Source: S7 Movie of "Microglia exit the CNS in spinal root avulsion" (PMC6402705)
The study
The authors use a laser to injure spinal sensory roots in living, anaesthetised zebrafish at 4 days post fertilization, as a model of obstetrical brachial plexus injury, and film how microglia and macrophages behave.

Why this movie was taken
It is one of a set used to examine how these phagocytic cells behave around cells of the same or the other type. Tg(pu1:gfp);Tg(sox10:mrfp) fish: GFP labels microglia and macrophages; mRFP labels sox10+ glial and neuronal cells. Spinning disk confocal, an excerpt from a 24-hour time-lapse. Top: merge, GFP green and mRFP red (overlap yellow). Bottom: one channel in grey, apparently GFP. Dark blue triangle: microglia 1; light blue triangle: microglia 2. The yellow box is a region of interest drawn by the authors. The printed clock runs 00:00 to 02:00, apparently hours:minutes; frames in the study were 1 to 5 min apart. No scale bar; the caption does not say where any injury lies relative to this field.

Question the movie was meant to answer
How does each of the two microglia move over time, and does the path of either relate to the other cell?

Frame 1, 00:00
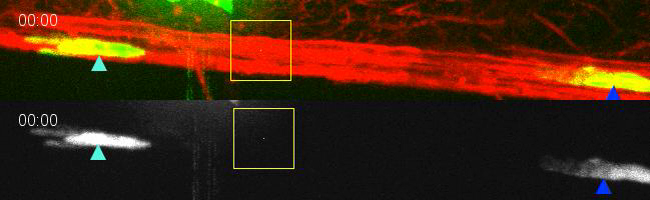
Two microglia lie far apart along one sox10+ tract, and nothing separates them except labelled fibres. The tract is a dense bundle of parallel mRFP+ processes, with a loose mesh of labelled processes along one edge and a thin branch leaving the other, unlabelled edge. This layout resembles the ventral longitudinal tract of the cord, with a nerve root leaving it, more than the dorsal sensory tract; that is a guess, because the orientation is not given. Because sox10 also marks glia, mRFP alone cannot tell axons from glial membrane.

Microglia are the resident phagocytes of the central nervous system. In other work they survey by extending and retracting processes, and in the uninjured zebrafish spinal cord whole cells also migrate constantly (PMC4553390). Because pu1:gfp marks macrophages too, the identity of these two cells rests on the authors' labels. The experiment asks whether either cell's path depends on the other, through attraction, contact or avoidance.

Both cells now look stretched along the fibres, as if the tract guides their shape. Microglia 2 has a compact, bright body tapering at one end, with two thin processes at the end away from its partner. Microglia 1 is only partly in view and sends a fainter, broader extension toward microglia 2. The cells do not touch, and the boxed stretch between them holds no GFP+ cell. Another strongly GFP+ structure, perhaps a third phagocyte, sits beside the tract. One frame cannot show direction of travel.

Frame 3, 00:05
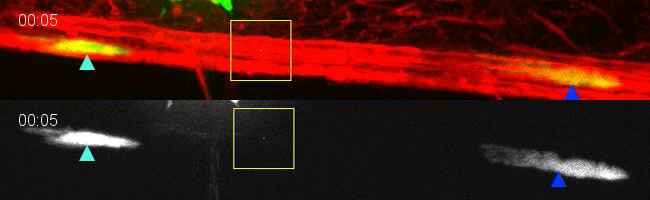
Microglia 1 is migrating along the tract toward microglia 2, moving its whole body rather than just extending a process. In five minutes its front advances by roughly two-fifths of its present length, and its rear, previously out of view, is drawn in behind it. The faint, broad extension seen earlier is therefore its leading end. Most of the GFP+ cytoplasm still sits toward the back, as expected if actin-driven protrusion leads and rear contraction, probably myosin-driven, pulls the bulk along. Its dimmer GFP may mean it has spread thinner or shifted in depth among the fibres.

Microglia 2 keeps its tapered shape and slips slightly the other way, away from microglia 1, by far less. The branch leaving the tract barely shifts, so tissue drift explains little of microglia 1's advance.

The gap narrows, but the cells remain well separated and the boxed stretch is still empty. Attraction to microglia 2, a shared cue or simple guidance by the fibres could each explain this path.

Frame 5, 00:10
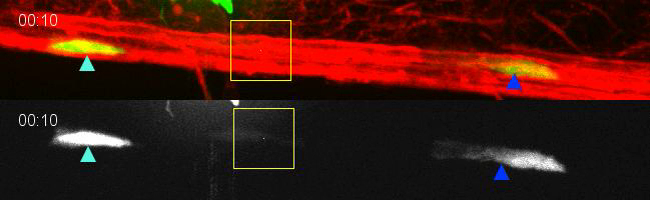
Microglia 1 keeps migrating along the tract toward microglia 2 at a broadly steady pace. Its front advances by about a third of its length and its rear by slightly more, so the cell shortens a little as the back catches up. The dim, broad leading end and brighter rear persist, which supports one maintained front-to-back polarity rather than random probing. Its path follows the fibres, so they may act as a track, though contact with them is not resolved here.

Microglia 2 stays in place but becomes more compact. It draws in the thin processes at its far end, and its tip facing microglia 1 retreats slightly, while the body hardly moves. Its earlier slight slip may therefore have been a shape change rather than travel. Local actin remodelling probably drives this.

Microglia 1 alone is closing the gap, but that gap is not quite empty: a very faint GFP+ streak now crosses the box, joined to neither cell and about one body length ahead of microglia 1's front. It could be another phagocyte or a fine process near the edge of focus. Microglia 2's retraction without visible contact could be a response to a diffusible signal, but ordinary process turnover explains it equally well.

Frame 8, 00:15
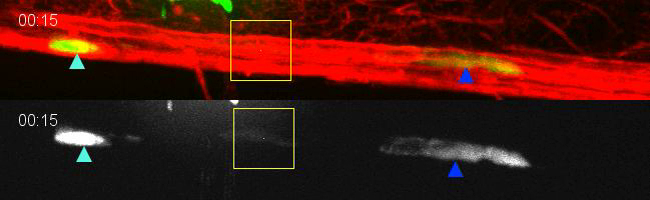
Microglia 1 keeps migrating along the tract toward microglia 2, now stretching as it goes. Its front advances by roughly two-fifths of its length and its rear by about a quarter, reversing the slight shortening of the last interval. Protrusion and rear retraction are therefore alternating in the lead within one persistent polarity. GFP+ cytoplasm is now spread more evenly along the body, with a shallow indentation near the rear, perhaps where the cell squeezes past fibres or contracts. The leading end has a brighter rim around a dim interior, suggesting a thin, spread lamella or a vacuole.

Microglia 2 holds its far end in place but shortens on the side facing microglia 1. Its tapered tip thins to a faint, broken-looking process, with a small GFP+ spot just beyond the body, so most cytoplasm has withdrawn while a fine extension probably remains. This is remodelling, not clear flight: the cells are still far apart and the boxed stretch holds no cell body, so contact cannot be the trigger.

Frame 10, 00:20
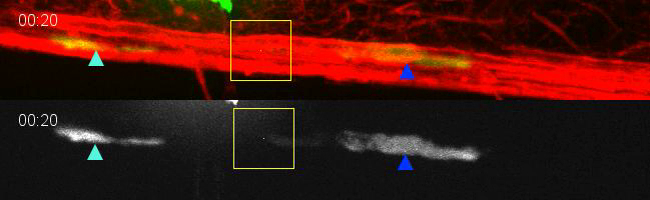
Microglia 2 now reaches toward microglia 1, reversing its earlier withdrawal. The faint, broken extension has become a continuous thin process that passes beyond the former GFP+ spot, while the rear of the cell stays put. Its body is slimmer and dimmer, so cytoplasm has probably flowed into the process, though a shift in depth could also dim it. This weakens the idea that microglia 2 was avoiding its partner; the earlier retraction was more likely part of ordinary process turnover.

Microglia 1 keeps migrating along the tract. Its rear advances by about a third of its length and its front by slightly less, so the cell shortens a little. Its rear narrows into a tail with a bright tip, consistent with contraction drawing cytoplasm forward, while its front is lobed with dim interiors, perhaps vacuoles.

The faint GFP+ streak between the cells has shifted along the tract toward microglia 1 and now almost adjoins its front. A process pushed out by microglia 1 should lengthen the other way, so the streak may be a separate GFP+ cell or process near the edge of focus; a depth change in a fine process of microglia 1 remains possible. Microglia 1 and microglia 2 are not seen to touch.

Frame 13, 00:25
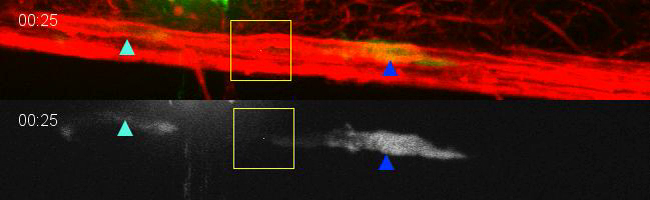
Microglia 2 appears to be moving bodily toward microglia 1 for the first time. Its brightest GFP+ cytoplasm now lies near the tip of the process it extended earlier, which has advanced a little further. Only a faint arc and a small spot remain where the body was. Probably the thin process pioneered the path and the cell is now pouring its contents into it, leaving a tail behind. The strong dimming suggests part of the cell has also moved out of the focal depth, so how much cytoplasm was transferred is uncertain.

Microglia 1 slows sharply: its dense front and its rear each advance by only about a tenth of its length. Its cytoplasm gathers mid-body, its rear tapers, and its front becomes irregular with small projections. The faint streak entering the box is now continuous with this front. It could be a thin leading process of microglia 1, or a separate GFP+ structure that microglia 1 has reached, since it first appeared well apart from the cell; if separate, touching it could explain the slowing.

The two labelled microglia are now approaching each other, but a clear gap remains. Microglia 1's slowing therefore precedes any visible contact with microglia 2; a mutual signal is possible but not shown.

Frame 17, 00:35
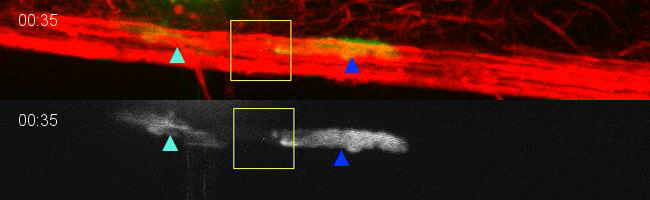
Both microglia are now migrating bodily toward each other, and the gap between them has roughly halved without visible contact. Microglia 2 has released its old site: the GFP+ remnant left behind is gone, and its rear and front advance together at a fairly steady pace, past the branch in the tract. This confirms travel rather than just extension. Its body has also brightened and refilled, so its earlier dimming was probably stretching or a depth shift, not lasting loss of cytoplasm. Its front now splits into fine processes.

Microglia 1 does something different. The tip of the faint streak joined to its front barely advances inside the box, while dense cytoplasm fills that stretch, so it now behaves as a leading process of microglia 1, whatever it was at first. The rear moves up quickly at first, then more slowly, shortening the cell by about a third. Probably the tip is anchored or stalled while rear contraction continues. The tip ends in a bright, slightly forked edge, possibly probing.

Microglia 2 thus now closes most of the gap. The convergence fits mutual attraction, but a shared cue between them could produce it too.

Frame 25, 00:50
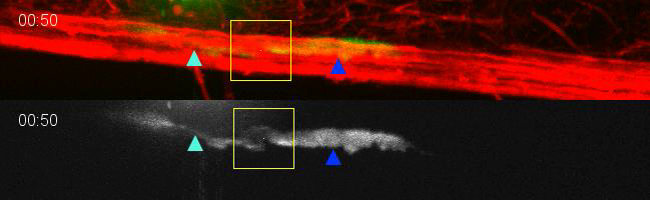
The two microglia now appear to make first contact, through slender front processes while their bodies stay apart. Both rears stop advancing, so the final gap closes by protrusion rather than whole-cell travel. Microglia 2's front reaches the box by 00:40. By 00:45 microglia 1 has rapidly spread a dim, forked front with a loop-like outline, and a faint GFP+ thread links the two. Actin-driven protrusion probably forms this front, so its earlier stall was temporary.

By 00:50 the loop has faded and microglia 2's process has thickened into the box, apparently beneath it, while its rear body dims. Cytoplasm is probably flowing into the process, though a depth shift may contribute. Microglia 1's body holds its place and keeps a thin trailing process.

A narrow dark break remains between the brightest tips. With one shared label, touching cannot be told from overlap in depth, nor can each branch be assigned securely. Spreading just before apparent contact favours mutual sensing, but does not prove it.

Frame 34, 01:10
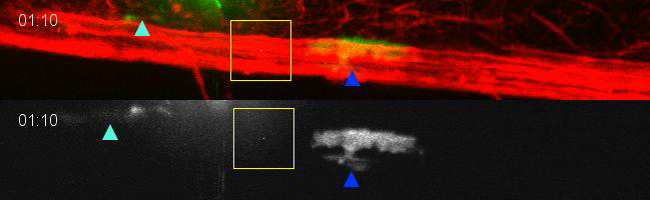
The two microglia separate after their apparent contact, as if it triggered mutual repulsion. By 00:55 both front processes have withdrawn, reopening the gap, so any adhesion was brief. Microglia 2's front pulls back quickly until 01:00, then more slowly, while by 01:05 a dim process runs from its other end along the tract, away from microglia 1. Its polarity has therefore probably turned round within about 15 minutes. By 01:10 only a faint piece of that process and brighter fragments near the tract's edge are in focus, so its full path is uncertain.

Microglia 1 retracts its front out of the box while its rear nearly holds still, shortening by about a quarter. This ends its forward migration without a clear reversal. Meanwhile, a small bump on its flank grows into a side process across the tract, branched by 01:10, so protrusion has shifted away from the contact side. The bump was already there, at the same place along the fibres, well before contact; the encounter may have released growth there, but did not choose the site.

This resembles contact inhibition of locomotion, known in Drosophila haemocytes, in which colliding cells collapse their fronts and repolarise; in neural crest cells a switch from Rac1 to RhoA activity at the contact drives the collapse (PMC4761371). Loss of a shared attractant could also end the approach, but the near-simultaneous withdrawal favours contact.

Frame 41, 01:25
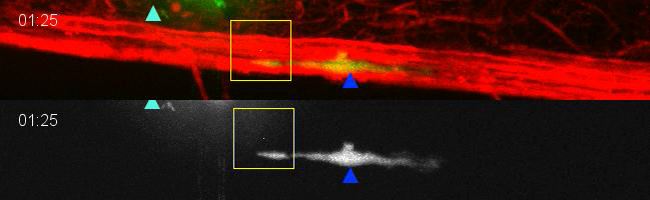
Microglia 1 moves its whole body across the tract through the side process it grew after contact. By 01:15 the process has spread along the fibres, first mainly toward the box, while the old body shortens from both ends. By 01:20 the body is a funnel draining into a long process running both ways, and by 01:25 only a stub remains. Cytoplasm, and probably the nucleus, has squeezed through the narrow neck, likely pushed by actomyosin contraction. The side process was thus a new route, not just sideways probing.

The cell is now slender and bipolar, nearly twice its 01:10 length. One tip re-enters the box by 01:20 and then nearly stalls, while the opposite tip keeps growing, so it has not chosen a direction.

Microglia 2 is down to one small, faint piece near the tract's edge at 01:15, and by 01:20 only specks remain at the field edge, beside the strongly GFP+ structure. It has probably left the view or focus. A speck was visible at that place before microglia 2 came near, so these last specks may not belong to it. Microglia 1's return toward the contact site after its partner's departure fits brief repulsion, but ordinary surveying could also explain it.

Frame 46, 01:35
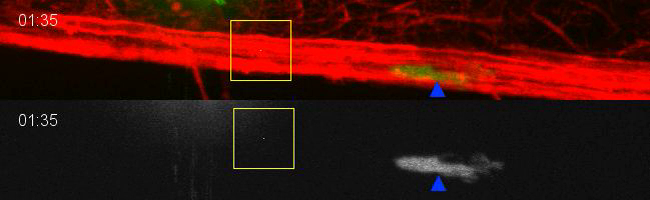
Microglia 1 has now chosen a direction: it migrates along the tract away from the contact site, back the way it came. By 01:30 it has lost the long process that reached into the box, and its trailing end lies at the old stub, which barely moved. By 01:35 that end is smooth and rounded, the stub has been absorbed and the whole cell has left its former position. The rear advances about twice as far as the front in each step, faster at first, so the cell shortens by about two-fifths. Rear contraction, probably myosin-driven, is thus outpacing actin-driven protrusion at the front, which has become branched.

The tip that re-entered the box was therefore a passing probe, not a return toward the partner. From 01:30 nothing can be assigned to microglia 2; the one speck left at the field edge matches one seen there early on, and it too is gone by 01:35. The reversal fits repolarisation after contact, but it comes some 40 minutes later. In companion films from the same study, microglia on such tracts also turn back with no partner in view, so a new cue or ordinary surveying remains possible.

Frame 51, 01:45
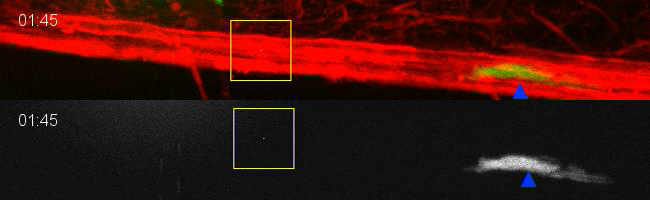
Microglia 1 keeps migrating along the tract away from the contact site, now with its front pulling ahead. In the first five minutes its front advances almost half its 01:35 length and its rear by only about a quarter. The rear then speeds up, but the cell still ends about a third longer. Protrusion has thus overtaken rear contraction, the opposite of the last interval.

By 01:40 the branched front has resolved into two prongs, a long, dim one with a rounded tip and a short, brighter one. By 01:45 one slender leading process remains, probably the long one, and the body has moved over the short prong's site. The prongs probably competed for actin and membrane until one won. GFP+ cytoplasm fills the body brightly behind it, and a faint tail trails at the rear.

Microglia 2 does not return and the box stays empty, so this movement needs no renewed contact. It fits persistent polarity after repulsion, but a new cue farther along the tract remains possible.

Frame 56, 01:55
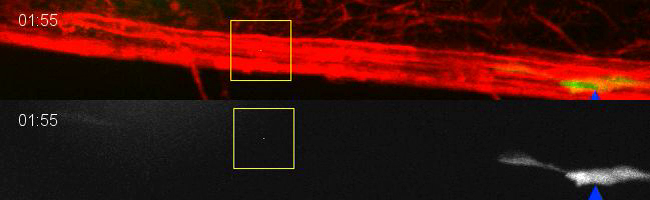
Microglia 1 keeps migrating along the tract away from the contact site, but it now also sends a process back along the way it came. By 01:50 its rear has advanced by almost half its 01:45 length and its front by much less, so the cell shortens by nearly a third and GFP+ cytoplasm fills the former leading process. Rear contraction has retaken the lead.

By 01:55 the body has advanced more slowly, its front reaching the field edge. A thin process with a dim, wider end now trails from the rear, over ground the body occupied at 01:45. That ground looked empty at 01:50, so the process is probably a new rearward protrusion, although a tail retained out of focus is possible. The cell's polarity may therefore be loosening, or it may be surveying behind itself.

A very faint GFP+ streak also appears on microglia 2's side of the tract. It could be microglia 2 or another phagocyte near the focal plane, but one dim frame cannot show a return.

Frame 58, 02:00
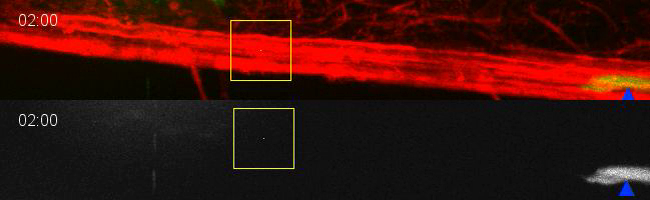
Microglia 1 withdraws the thin rearward process and keeps migrating along the tract away from the contact site, so its polarity holds. The process is gone within five minutes, while the rear advances by about a fifth of the body length that was in view at 01:55. My suggestion that polarity was loosening now looks too strong: this was a brief probe or a last retracting tail, though a depth shift could also hide it. GFP+ cytoplasm is spread more evenly behind a tapered rear, probably because contraction moved it forward; the front is out of view, so its protrusion cannot be judged.

On microglia 2's side, the faint GFP+ signal has left its earlier place and now lies in dim, broken patches farther along the tract, almost up to the box. Some GFP+ cell near the edge of focus may therefore be moving toward the old contact site. It could be microglia 2 or another phagocyte; the signal is too faint to tell, and the box itself stays empty.

Across the movie, the microglia converge, apparently touch, retract and part. This fits contact repulsion, but one encounter, with microglia 1's delayed reversal and microglia 2 lost from view, cannot prove it.

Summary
Microglia patrol the nervous system by pushing out actin-driven processes and pulling the cell body after them. Here two microglia share one sox10+ tract, which probably guides their migration. From 00:00 to 00:20 microglia 1 migrates steadily toward microglia 2, while microglia 2 stays put and remodels its processes. Microglia 2 extends a thin process by 00:20 and around 00:25 follows it bodily toward microglia 1, which slows. Both approach until 00:35. By 00:45–00:50 slender front processes bridge the last gap in apparent contact, with the bodies still apart. By 00:55 both fronts withdraw. Microglia 2 retreats and by 01:05 sends a dim process back the way it came; it breaks into dim pieces by 01:10 and cannot be followed beyond about 01:25, probably partly through loss of focus. Microglia 1 grows a side process from a pre-existing bump, moves its whole body through it by 01:25, briefly probes back toward the box, then reverses. From 01:30 to 02:00 it migrates back the way it came, with front and rear alternately leading.

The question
The movie answers partly. Microglia 1's path is clear: approach (00:00–00:35), apparent contact (00:45–00:50), arrest and sideways repolarisation (00:55–01:25), then reversal (01:30–02:00). Microglia 2 first stays in place, approaches from about 00:25, and retreats after 00:50 with a new process pointing away, but its later path is lost; faint GFP+ signal on its side at 01:55–02:00 cannot be assigned. The paths appear related: both fronts withdraw together just after they meet inside the box, and similar boxes mark contact regions in companion films. The cells end far apart, which fits contact-dependent repulsion. The relation is not proved. Touch cannot be told from overlap in depth, microglia 1's reversal lags by about 40 minutes, a shared cue could drive the approach, and this is one encounter. In companion films microglia also turn back with no partner in view, so the reversal alone is weak evidence; the joint withdrawal is stronger. Macrophages in another companion film are reported to touch without changing direction, so repulsion would not be a general response of pu1+ cells.

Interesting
1. Microglia 1 relocates by draining its body through a narrow side process (01:10–01:25). The process grows from a flank bump that was there before contact, so the encounter did not choose the site. The nucleus may be squeezed through the neck, as in other confined migrating cells. The body transfer is clear; the nuclear passage is a guess. A nuclear reporter and myosin II inhibition would test it.

2. Microglia 2 starts toward microglia 1 before any visible contact (00:20–00:35), and microglia 1 spreads its front just before they meet. The cells may sense each other at a distance, for example through purines. My confidence is low, because a shared cue or chance would look alike, and a faint GFP+ streak between them from 00:10 may be a third cell or process. Deeper imaging, purinergic receptor mutants, or ablating one cell before contact, would test it over many pairs.

3. Microglia 1's front shows lobes with dim interiors (00:15–00:20) and later a loop (00:45), which may be partly microglia 2's. These could be vacuoles, macropinosomes or thin folded lamellae, suggesting that it takes up material while migrating. My confidence is low at this resolution. Membrane and endolysosomal markers, with a fluid-phase tracer, would distinguish them.

